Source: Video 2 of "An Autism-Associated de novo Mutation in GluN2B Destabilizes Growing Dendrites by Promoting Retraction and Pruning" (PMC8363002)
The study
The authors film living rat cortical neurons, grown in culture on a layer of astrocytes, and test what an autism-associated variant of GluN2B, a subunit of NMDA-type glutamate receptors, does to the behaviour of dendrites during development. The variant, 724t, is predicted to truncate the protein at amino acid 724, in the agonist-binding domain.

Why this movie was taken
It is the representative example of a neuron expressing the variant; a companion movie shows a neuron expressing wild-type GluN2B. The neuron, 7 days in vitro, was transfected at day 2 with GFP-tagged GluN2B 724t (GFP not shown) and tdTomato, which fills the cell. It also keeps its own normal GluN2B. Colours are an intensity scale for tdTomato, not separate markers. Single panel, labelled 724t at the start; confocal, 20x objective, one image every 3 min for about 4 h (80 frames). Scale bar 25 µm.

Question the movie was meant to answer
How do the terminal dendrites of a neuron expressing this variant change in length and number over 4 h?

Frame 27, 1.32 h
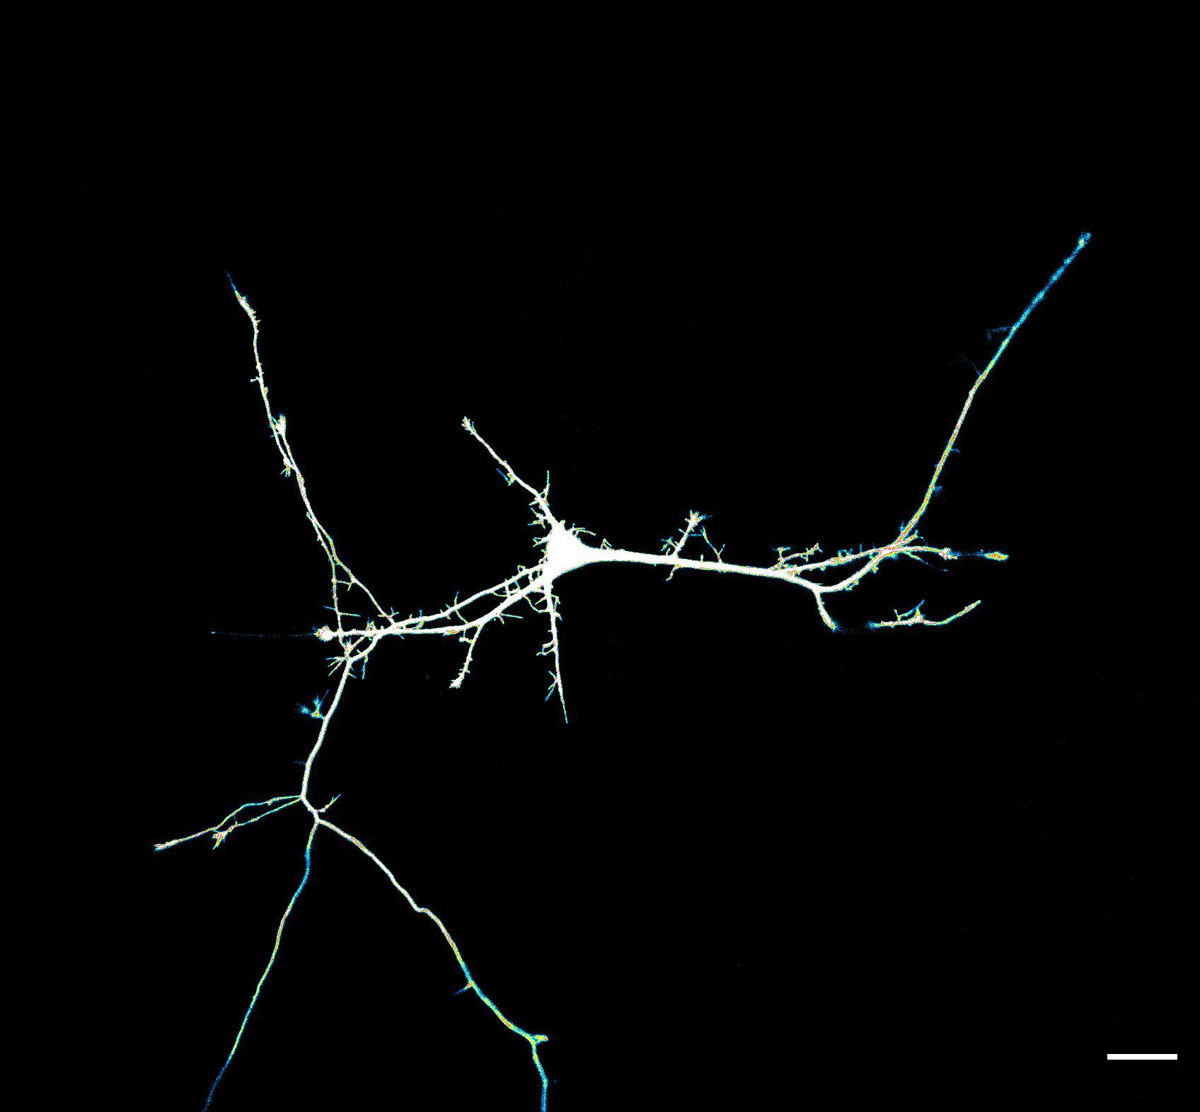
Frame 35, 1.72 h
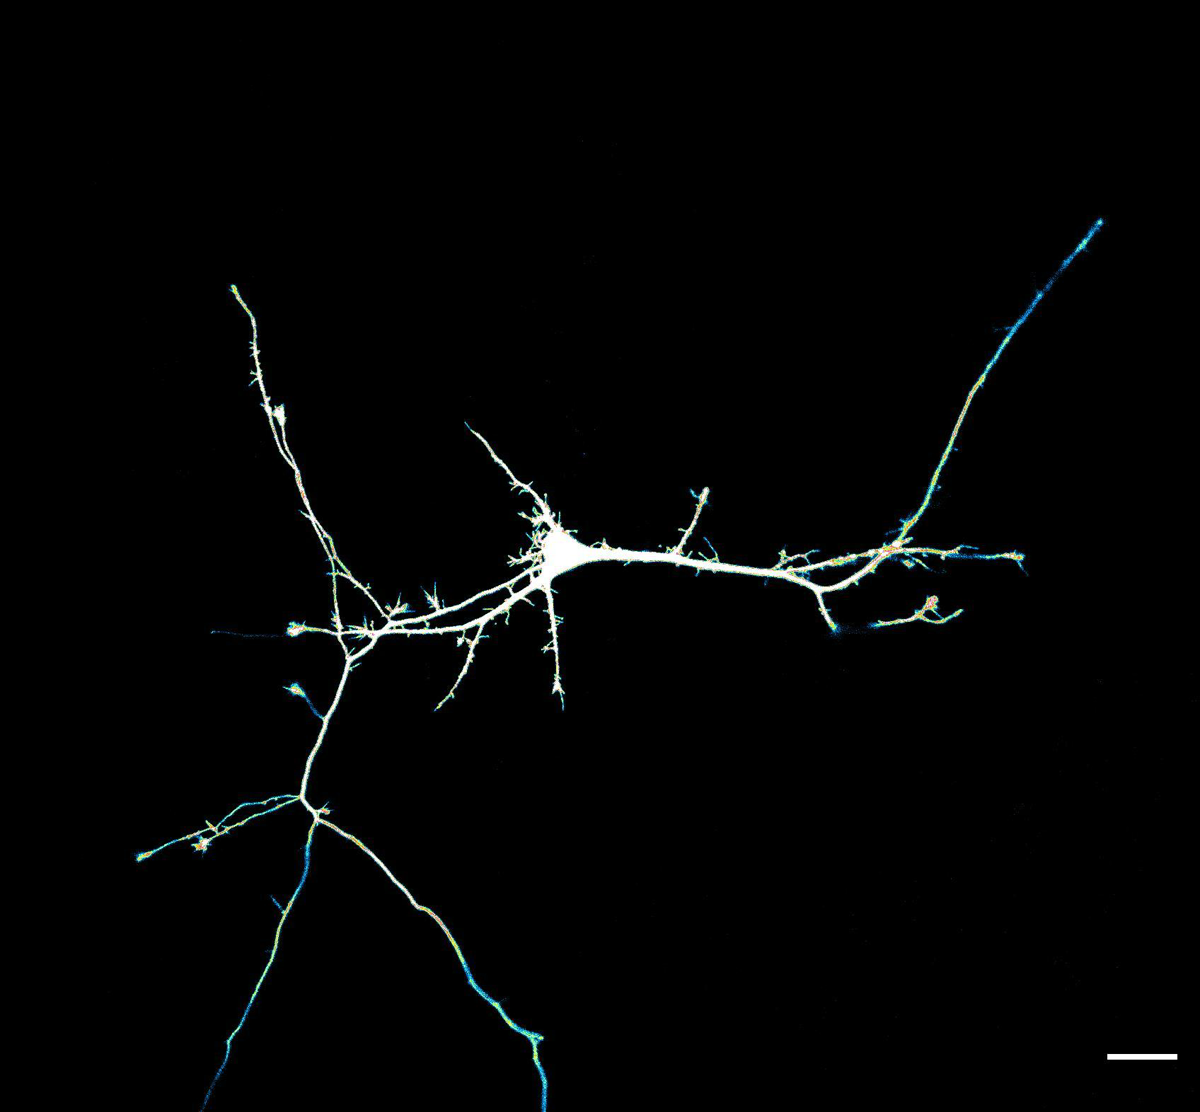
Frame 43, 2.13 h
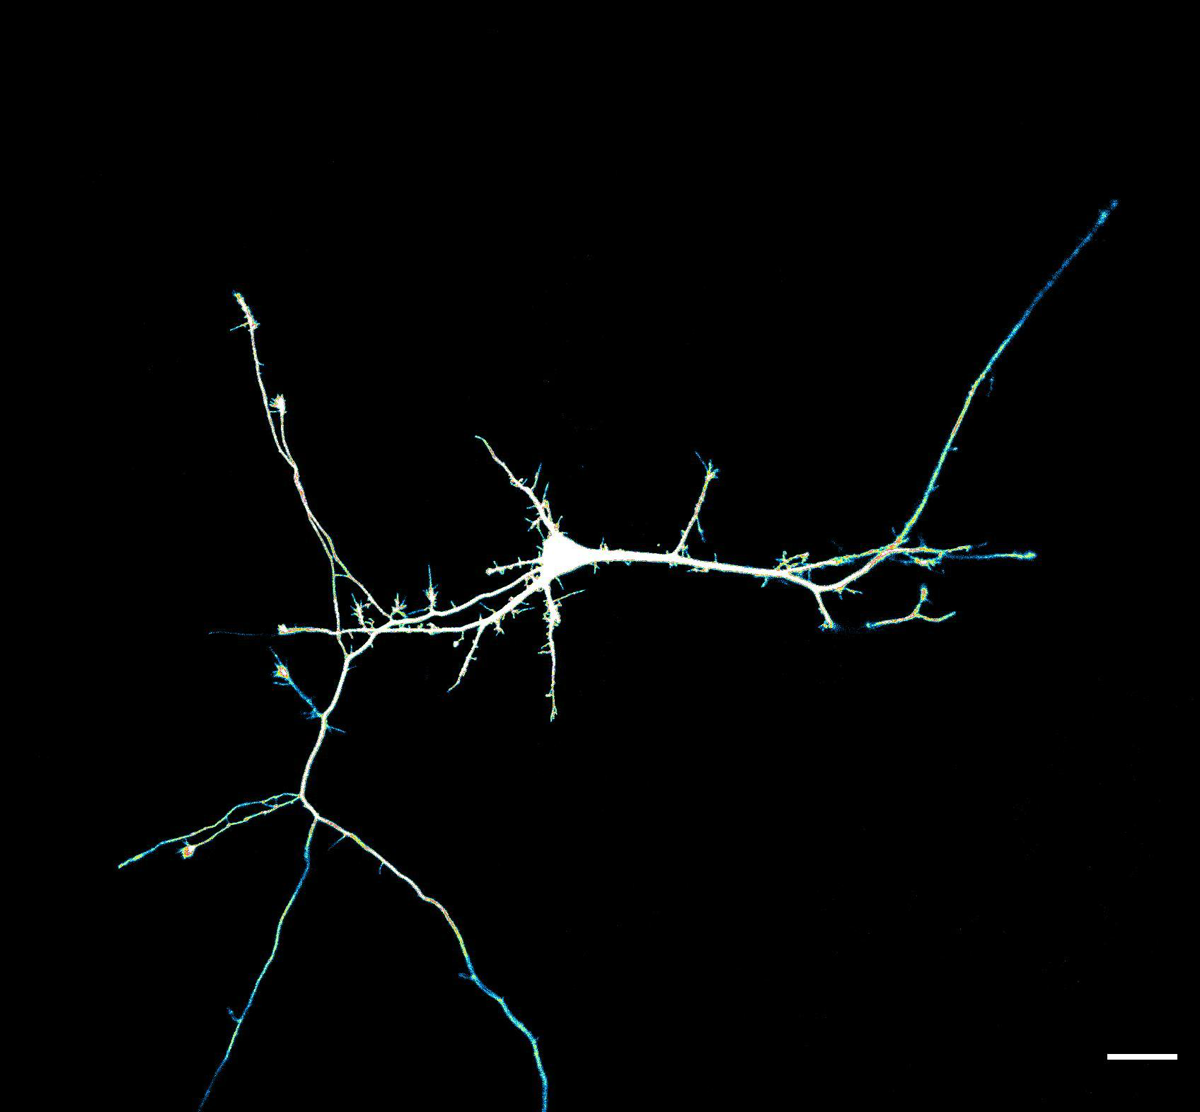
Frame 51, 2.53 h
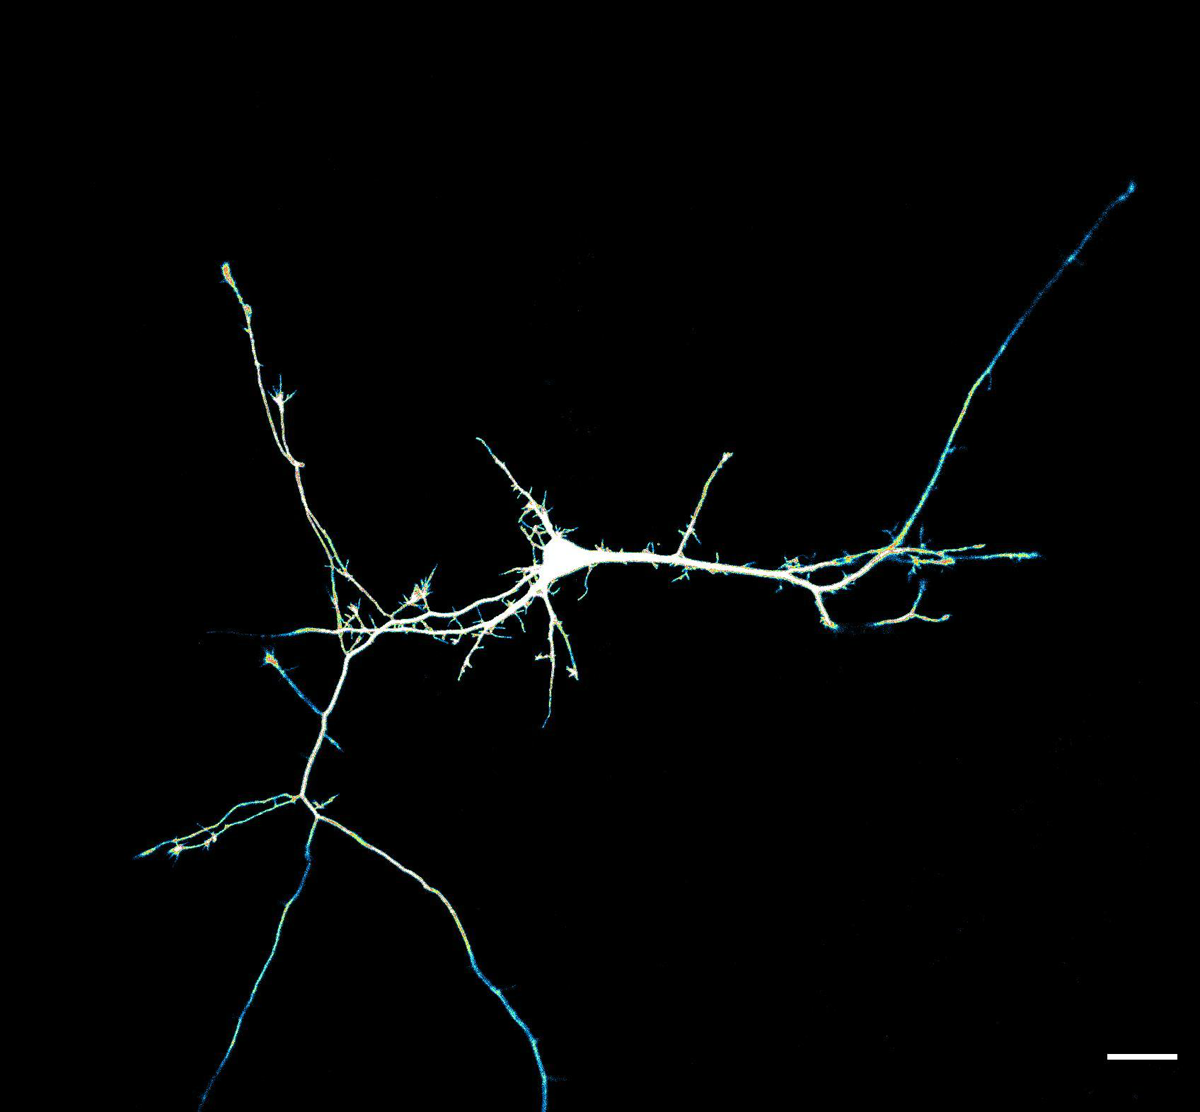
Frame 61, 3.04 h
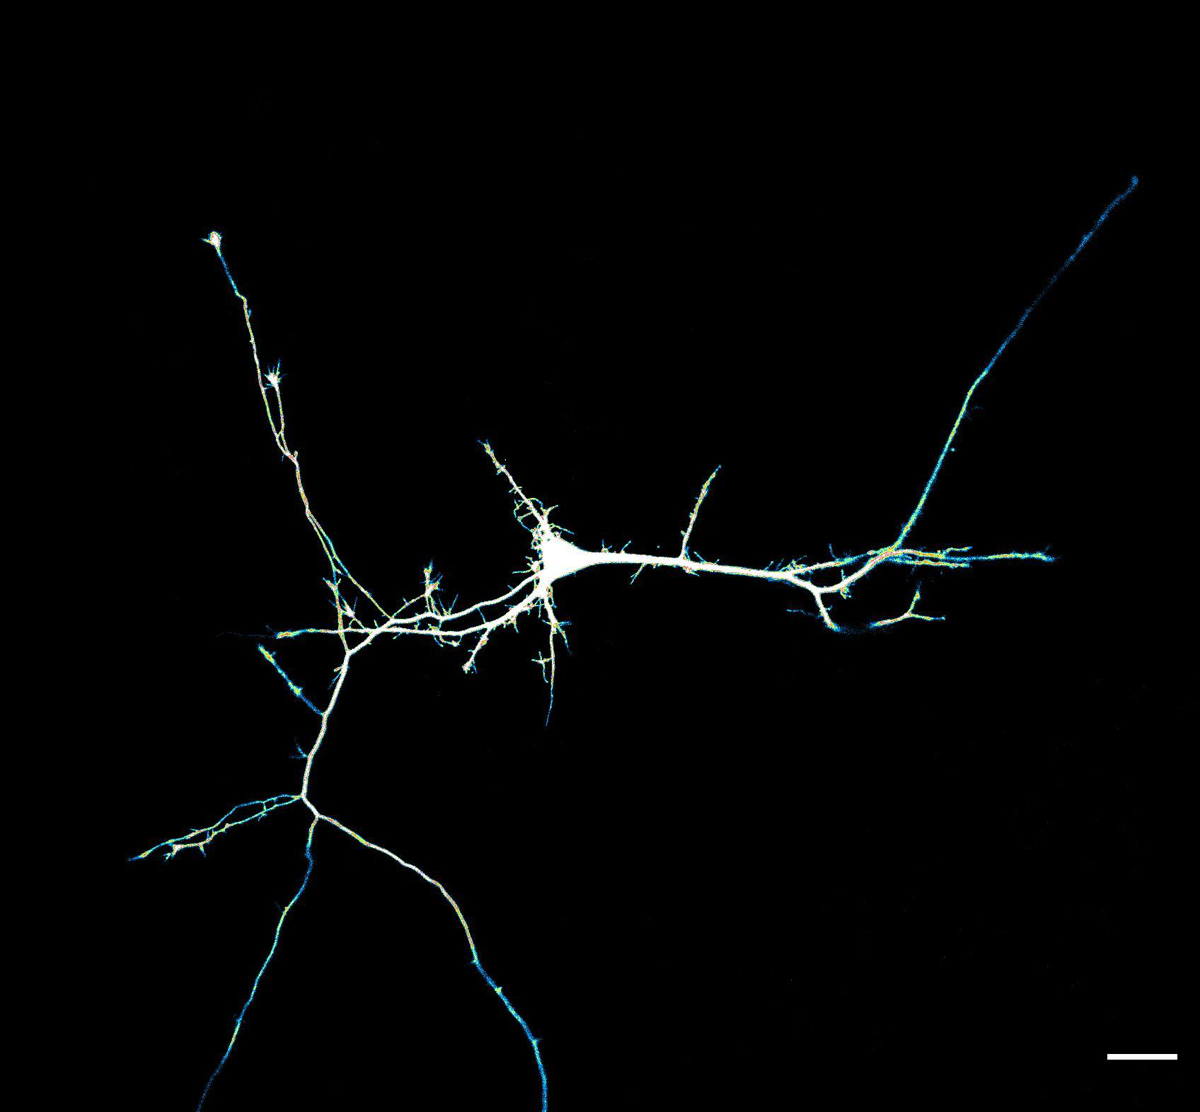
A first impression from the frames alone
A swollen tip shuttles back and forth along a faint thread that persists for about three hours. The bulb recedes by about 1.3 h, advances until about 2.1-2.3 h, recedes near 2.5 h, advances near 2.9 h and recedes again by about 3.3 h, over a range of roughly 15 µm. The faint thread remains ahead of it in most frames. The notes call the thread a retraction fibre and track. Ordinary retraction fibres need not last this long or support several return trips, so two alternatives deserve a test. The thread may be a very thin, living distal dendrite into which cytoplasm is pumped and withdrawn, or a separate thin neurite of the same cell on which the bulb crawls. If it is the same dendrite, the true tip may barely move while its visible end oscillates, and a length score based on brightness would record false growth and retraction.

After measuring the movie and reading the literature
Withdrawing dendrite leaves a lasting thread, then regrows
In one young nerve cell, one branch drew its bright contents back by about 20 micrometres while its far end stayed put as a faint thread, then its swollen end grew part-way back along that thread before the thread let go.

This report rests on one dendrite of one neuron. It could not test mechanism: there is no cytoskeletal or membrane marker, no photobleaching and no raw data.

The leftward dendrite begins as one ordinary tapered process with a small growth cone. Over about an hour its bright contents withdraw by about 20 µm and round into a bulb. The far end stays behind as a faint thread whose tip moves only slightly, and outward, over frames 10-52. The bulb then returns 13-17 µm by 2.2 h. From about 2.7 h the thread's end pulls inward, and from about 3.2 h the bright front retreats again by about 9 µm, leaving a dim residue. The observation is real, but 'several return trips' is too strong: there is one large cycle, a wobble of about 5 µm near the noise, and a final retreat. The end is stationary for about 1.9 h after thinning; three hours requires counting a shrinking remnant.

That thread and dendrite are one process is well supported, because the thread forms by gradual thinning with an unchanged end point. A separate neurite used as a track is unlikely: when the returning shaft bowed about 2 µm aside, no line remained on the old path at x=300. That test is clean at one position only; nearer the bulb it is uninformative.

Whether cytoplasm is pumped in and out remains open. The thread brightened about twofold during the return while dim pixels overall stayed flat, but the correlation vanished in frames 45-64, the thread faded with the front still forward, and another thin process brightened about 1.5-fold at the same time.

The measuring caution holds for this dendrite: from frame 10 to 1 h the front loses about 16 µm while the distal end does not retract. Figure 1B marks its end about 20 µm short of the faint visible end, though an illustrative arrow need not be the traced end. Both measures end in net loss at 4 h, so the endpoint sign would not change. Nothing follows about the paper's group comparison; Figures 3 and 4 were read as captions only.

Of three retracting processes viewed at high gain only this one left a stationary thread, and the wild-type movie gave no match in two regions, which does not show absence. The behaviour is known in kind: PMC3705140 describes attached retraction fibres, bulbs, release of distal contacts and re-growth along remnants. What remains new is a single long-lasting dendritic example.

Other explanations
(1) Separate thin neurite used as track, about 0.08: no such line beside the displaced shaft at one clean position, and the thread arises by thinning of this dendrite; it could lie exactly under the shaft.
(2) Living thin dendrite with microtubules and cytoplasm pumped in and out, about 0.15, overlapping the main reading: the thread carries the cytosolic label, but the brightness test is mixed and no cytoskeletal marker exists.
(3) Focus, display or bleaching artefact, about 0.05 for the movements (constant gain and focus lock; the front changes shape and moves sideways); about 0.4 for the twofold thread brightening.
(4) Actin wave meeting a growth cone, about 0.1 as a cause of the return: the 15-20 µm pull-back in PMC5741660 is similar in size, but there the growth cone itself moves, and no wave is seen here.
(5) Effect of the variant: untestable with one cell.

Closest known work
Nearest: PMC3705140 (opened at passages). It lists re-growth along neurite remnants (retraction fibres) among the fates after collapse, citing earlier work not opened by me, and describes retraction bulbs and actin-filled membrane tubes that lengthen until distal contacts release. Same: bulb, persistent attached thread, regrowth along it, late release. Left as new: only that it is a cortical dendrite, with a stationary end for about 1.9 h, in one example.
PMC5741660 (opened at passages): transient 15-20 µm growth-cone retraction and return with actin waves; the passages read mention no anchored thread.
PMC4805541, PMC5372798: search abstracts only.
PMC8363002: the source, opened.

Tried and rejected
Wide-band bulb tracking, contaminated after about f45; component tracking, crashed; both replaced by a check. Regular oscillation: not supported. Separate track: vertical profiles speak against it at one clean position. Refilling by cytoplasm: brightness evidence mixed, not claimed. Other examples: the downward dendrite retracts with a moving tip; the lower-left process was cut off by my crop and is uninformative. A neighbouring neurite's filopodium approaches the thread around f43-44, shortly before it dims: one coincidence, not pursued. Searches 21, 22, 26-28, 32-34 and 38 gave no closer dendrite case.

